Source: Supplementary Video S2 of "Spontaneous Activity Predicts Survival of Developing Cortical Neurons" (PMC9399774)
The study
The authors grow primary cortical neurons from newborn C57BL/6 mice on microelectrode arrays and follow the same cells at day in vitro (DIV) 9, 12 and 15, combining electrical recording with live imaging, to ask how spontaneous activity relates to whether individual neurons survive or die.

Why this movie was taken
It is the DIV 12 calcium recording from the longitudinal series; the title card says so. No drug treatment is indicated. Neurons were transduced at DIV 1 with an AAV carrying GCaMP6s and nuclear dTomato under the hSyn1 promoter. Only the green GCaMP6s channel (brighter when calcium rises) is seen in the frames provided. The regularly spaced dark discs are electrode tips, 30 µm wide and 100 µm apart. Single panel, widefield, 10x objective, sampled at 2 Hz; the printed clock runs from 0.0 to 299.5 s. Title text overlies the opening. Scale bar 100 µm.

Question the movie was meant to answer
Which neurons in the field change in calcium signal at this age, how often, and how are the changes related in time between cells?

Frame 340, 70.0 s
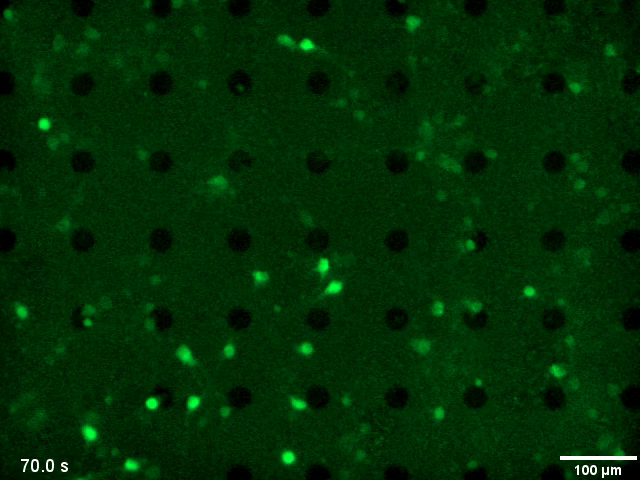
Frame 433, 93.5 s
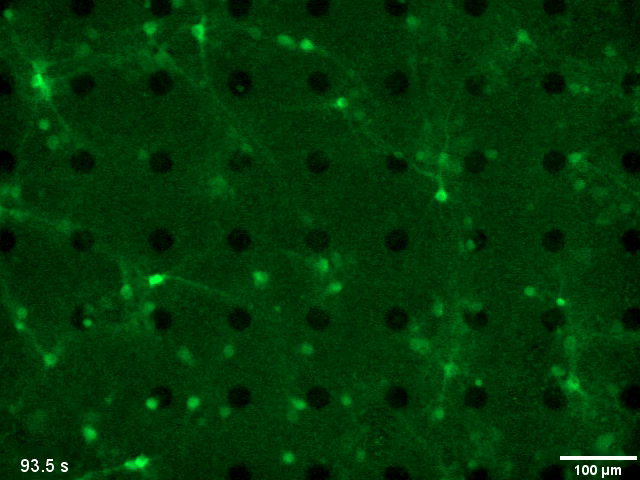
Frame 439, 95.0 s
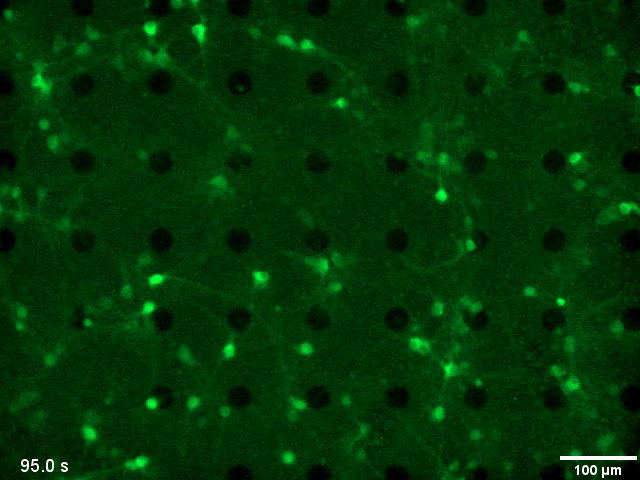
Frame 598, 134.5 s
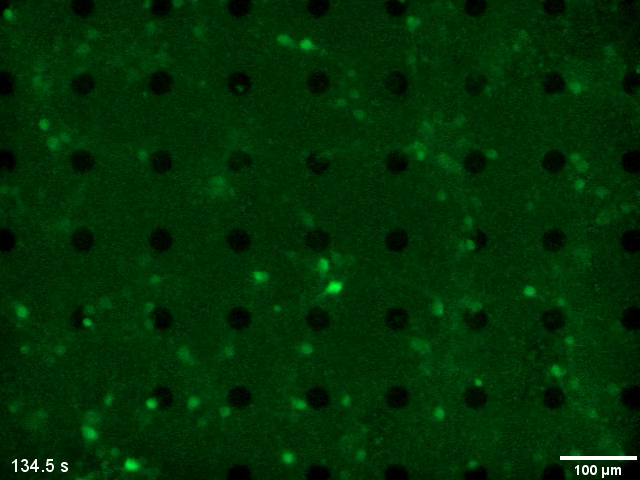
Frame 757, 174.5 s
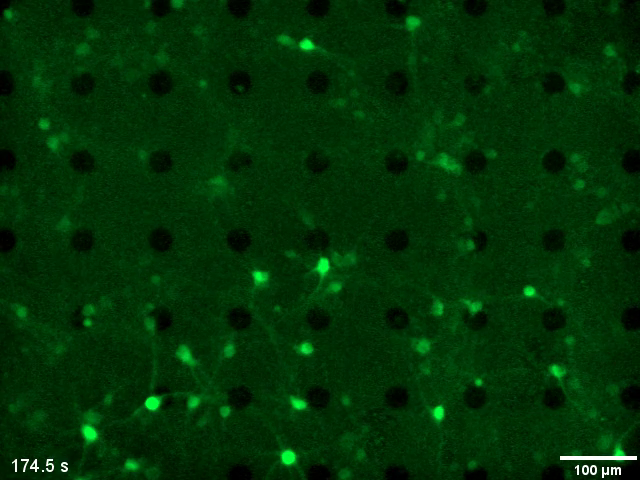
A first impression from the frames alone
Intermingled neurons form two nearly independent synchronous ensembles with different rhythms. Seen: at 47.5 and 65.5 s the lower-half ensemble is bright while the upper-left cluster and the branched neuron are dim. At 25.0 and 253.5 s the large-burst group is bright and most lower-half cells barely rise, although somata of the two groups lie beside each other at lower right. Known: dissociated cortical cultures of about two weeks often show network bursts recruiting most cells. Inference: a culture without imposed anatomy has split into dense recurrent assemblies that ignore spatial proximity. Selective wiring, shared birth date or cell type, or mutual inhibition could each produce this.

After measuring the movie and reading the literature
Two intermingled neuron groups keep separate rhythms
In one five-minute recording of one dish of mouse cortical neurons at day 12, two sets of cells living side by side (62 and 93 of 155 measured) mostly flash together on separate timetables, and a weaker trace of the same grouping is seen in that field three days earlier and three days later.

The claim lacks four tests that these files cannot supply: an independent culture, a cell-type label, a drug, and connection mapping. Cells were matched across days by position (fields align within a pixel), not by nuclear tag.

At DIV 12 the movie contains two groups of neurons that flash on separate schedules. Clustering 155 deduplicated traces gives 62 cells (A: lower-half ensemble and upper pair) and 93 cells (B: upper-left cluster, right chain, left cells). Cells correlate at about 0.6 and 0.5 within groups and about -0.1 across; across groups it is +0.12 without neuropil subtraction, so the separation is firm but the negative sign is not. Clustered separately, the two halves of the recording agree for 142 of 155 cells.

The contrast is sharpest early: 78/93 B and 7/62 A cells respond at 24-37 s, then 60/62 A and 0/93 B at 39-65 s. It is looser later: up to 16/62 A cells join a B burst, one B event recruits 21/93 B cells, and one A train only 20/62 A cells. A pulses about every 4 s in trains; B fires a few large bursts. The groups share territory: pairs under 50 um correlate at 0.56 within and -0.07 across groups, although one of three neighbour tests shows slight clustering.

In the same field at DIV 9 and DIV 15, the DIV 12 labels still predict correlation beyond every amplitude- or quadrant-matched shuffle. The effect is about a quarter as large. Clustering without labels agrees for only 78/110 and 100/139 active cells, DIV 9 clusters reproduce poorly across halves, and long events are shared. Near-exclusive firing therefore appears in one of three movies. Whether that is development or chance variation between recordings is untested.

The interpretation is partly supported. Two functional modules that ignore distance are seen; recurrent wiring is not. Higher resting signal and larger DIV 9 and DIV 15 events in A leave room for cell class or maturity. Evidence for mutual inhibition is weak: A is lower during B bursts (p 0.015), but this was tested only on subtracted traces, and A pulses in B bursts are not clearly fewer than chance.

The source paper shows spatially mixed modules at DIV 9 in Figure 6A. In the text, supplement legends and Figures 1, 2, 5 and 6, I found no separate rhythms and no membership over days; Figures 3, 4 and 7 were not opened. The nearest outside paper opened, PMC6739638, divides synchronised organoid-derived cells into clusters. This is a new case of a known kind.

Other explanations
1. Two cell classes or two maturation/excitability states (about 0.4 as a contributor, not exclusive). For: A has higher resting signal (10th percentile 17.4 vs 11.1, p 0.006 at DIV 12; also DIV 15, p 0.013) and larger events at DIV 9 (27 vs 17, p 0.0005) and DIV 15 (94 vs 56, p 0.014); 51/62 A and 59/93 B are active at DIV 9. Against: resting signal does not differ at DIV 9 (p 0.2), nor event size at DIV 12 (p 0.75), nor soma area (236 vs 226 um2, p 0.63). Untested by marker.
2. A is the GABAergic network (about 0.1). Against: A is 62/155 ROIs (40%), while the paper reports lower transduction of Gad67+ cells (41% vs 82% of neurons). No label, so not excluded.
3. Mutual inhibition (about 0.15). For: A is lower during B bursts (0.09 vs 0.20, circular-shift p 0.015). Against: this used neuropil-subtracted traces and was not repeated on raw ones; raw A traces rise slightly in B bursts (plot); 5 A pulses in B bursts vs 7.1 expected; no significant rebound (p 0.13).
4. Neuropil contamination or over-subtraction creates the grouping (below 0.03). Raw traces give the same split, and it beats amplitude-matched shuffles. It does explain the negative sign of AB.
5. Spatial domains (below 0.03 as a full explanation): quadrant-matched shuffles rejected, though k=3 purity is slightly raised.
6. One group is driven from outside the field. Not excluded.

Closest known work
Nearest, opened: PMC9399774 (the source). Same: spatially mixed functional modules in these cultures at DIV 9 (Figure 6A). Left as new: two separate rhythms, near-exclusive firing at DIV 12, and weak carry-over of membership in one field.
Nearest outside it, opened in part: PMC6739638. Same: calcium imaging of dissociated organoid-derived networks, with synchronised cells divided into several smaller clusters with positions. Differs: human; no two separate rhythms and no follow-up of membership in the parts read.
PMC4815764 (opened, passages). Sub-populations in dissociated rat cortical cultures; they are sequential parts of the same network burst.
PMC5549760 (opened, passages). Functional communities; spatially segregated regions that start whole-network bursts.
PMC3434456 (opened, passages). Two statistical unit clusters in 12-15-day cultures, mainly excitatory and inhibitory; defined by firing statistics, relevant to the cell-class rival.
PMC6214252 (opened, passages). Network metrics of bursting cultures; no coexisting ensembles in the passages read.
PMC9768383, PMC4175468, PMC6783273 (search abstracts only). Modularity from patterning, compartments or cell clustering.

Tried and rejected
- Neuropil artefact as the source of the split: raw traces give the same split. Anti-correlation is rejected as a claim: AB is +0.12 on raw traces.
- Duplicate ROIs: removed, result unchanged.
- Spatial domains: quadrant-matched shuffles beaten; slight clustering at k=3 remains.
- Signal-to-noise differences: amplitude-matched shuffles beaten.
- Soma size difference: none.
- B bursts triggering A trains: not significant (p 0.13).
- Significant anti-phase of group means: not found (31st percentile).
- Figure 6A being this field: no match above mirrored controls.
- Exactly two groups: weakened. With three or four clusters B subdivides while A stays at 60 cells, and one B sub-ensemble fires at 204-218 s.
- Splicing: only the title and last frame show near-zero frame difference.
- Not run: suppression on raw traces, independent cultures, nuclear-tag tracking, Figures 3, 4 and 7.

